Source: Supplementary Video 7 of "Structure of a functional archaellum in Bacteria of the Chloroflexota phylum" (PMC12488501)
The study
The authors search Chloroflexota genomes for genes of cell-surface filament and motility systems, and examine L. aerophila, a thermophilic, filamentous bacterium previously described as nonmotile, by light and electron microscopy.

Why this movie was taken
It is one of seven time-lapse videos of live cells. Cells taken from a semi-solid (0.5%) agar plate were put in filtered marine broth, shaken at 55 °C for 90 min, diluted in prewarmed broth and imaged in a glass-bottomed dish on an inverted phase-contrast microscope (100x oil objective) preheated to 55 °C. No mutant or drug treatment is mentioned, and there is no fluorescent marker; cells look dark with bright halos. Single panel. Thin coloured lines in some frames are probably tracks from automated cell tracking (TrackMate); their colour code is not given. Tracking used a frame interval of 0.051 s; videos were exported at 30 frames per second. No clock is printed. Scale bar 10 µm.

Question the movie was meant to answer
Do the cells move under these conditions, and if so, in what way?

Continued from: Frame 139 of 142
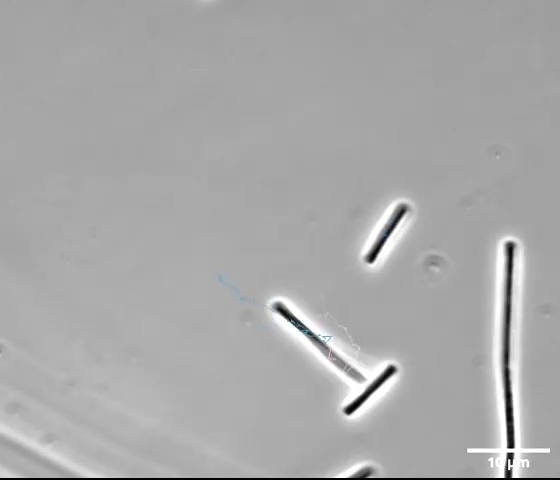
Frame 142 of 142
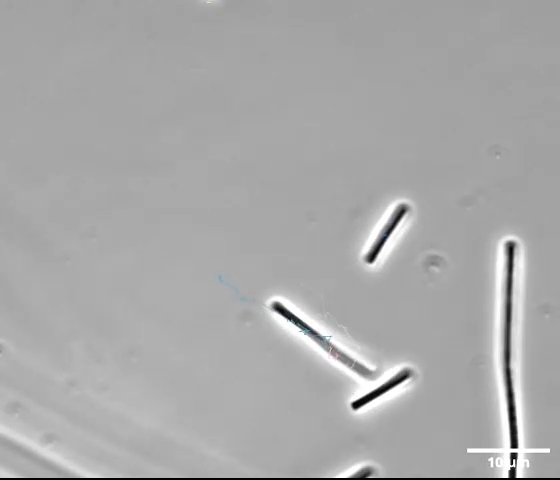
The short *L. aerophila* rod moves clear of its neighbour, so the two cells met without sticking. The short rod turns about 12° in the first 0.05 s, more than the roughly 3° expected thermally, then rocks by about 4°. In the last step its midpoint jumps about 1 µm obliquely as one pole blurs, and a gap opens beside the long rod's pole.

The long rod swings only 2–4° per step, each time probably opposite to the short rod. Such paired counter-rotation suggests fluid coupling or contact, though its small swings are near measurement and thermal noise. The filament keeps its bend and barely moves; the third rod stays fixed.

Overall, the free cells move more than thermal motion allows at 0.05 s per frame, and the long rod kept travelling with the same pole ahead, which fits weak or intermittent swimming and would contradict the nonmotile description. Movement in depth rules out twitching or gliding as the whole cause. But the steps show no memory from one frame to the next, even the long filament is agitated in similar proportion, and rods and filament share a net direction, so random agitation plus slow flow is not excluded. The machinery is unseen.

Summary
*Litorilinea aerophila* grows as chains of cells, and at 55 °C two free rods turned, tilted and travelled restlessly. Over about 7.2 s (taking 0.051 s per frame), the long rod (about 15 µm) was displaced roughly 29 µm and the short rod (about 8 µm) roughly 21 µm, against a few micrometres expected by diffusion. The long rod went along its own axis on average, about 0.2 µm per frame (4 µm/s), with the same pole ahead throughout; its largest shift came at about 2.6–3.0 s. The short rod mainly turned, broke away at about 3.3–3.8 s and made a curved axial move at 4.9–5.2 s. The rods met at about 6.2–7.1 s, then turned in opposite senses, and separated without sticking. The filament bent and shifted about 6 µm, while the third rod stayed fixed. An out-of-focus filament also drifted, so slow flow probably added to travel.

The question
The cells move, but this movie alone only partly shows swimming. The best evidence is the long rod's persistent axial travel, then the short rod's four aligned steps (frames 97–101). Movement in depth argues against twitching or gliding. Three findings limit the claim. Steps and turns were uncorrelated from frame to frame, so separate runs and tumbles cannot be told from chance strings of steps. Both rods took steps about two to three times the thermal size along, across and in turning, and the filament's sideways steps exceeded it about as much; Brownian motion would look like this if the true interval were some 0.3–0.5 s. Finally, the long rod's drift cannot be separated from flow. The fixed rod excludes stage drift but not flow, and there is no killed control. Later work reports that motile *L. aerophila* cells carry an archaellum, a rotary swimming filament, at the pole (PMC13319060); it would make swimming plausible, but nothing here shows it.

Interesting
First, the filament repeatedly bent about 14–15 µm from its tip, in both senses, through most of the movie. This could be a weak cell junction; other work saw filaments break irregularly along their length and shorten as cultures aged (PMC13319060). The bend is well supported, its role a guess. Membrane or septum staining and longer imaging could test it.

Second, the short rod moved off with its opposite pole ahead (frames 109–113), but about 30° off its axis. A reversing motor is possible, since archaella in archaea can turn both ways (PMC12024892); undirected steps would also do it. Fluorescent labelling of the filaments, with faster, time-stamped imaging, could decide.

Third, one rod stayed fixed beside mobile neighbours of similar size. It may be attached, perhaps by the hooks or pili reported on this species (PMC13319060), inactive or lacking the machinery. Its immobility is certain, the cause unknown. Gentle flow to detach it, viability and filament staining, and killed or energy-depleted cells at the same temperature could separate these and measure thermal motion and flow.

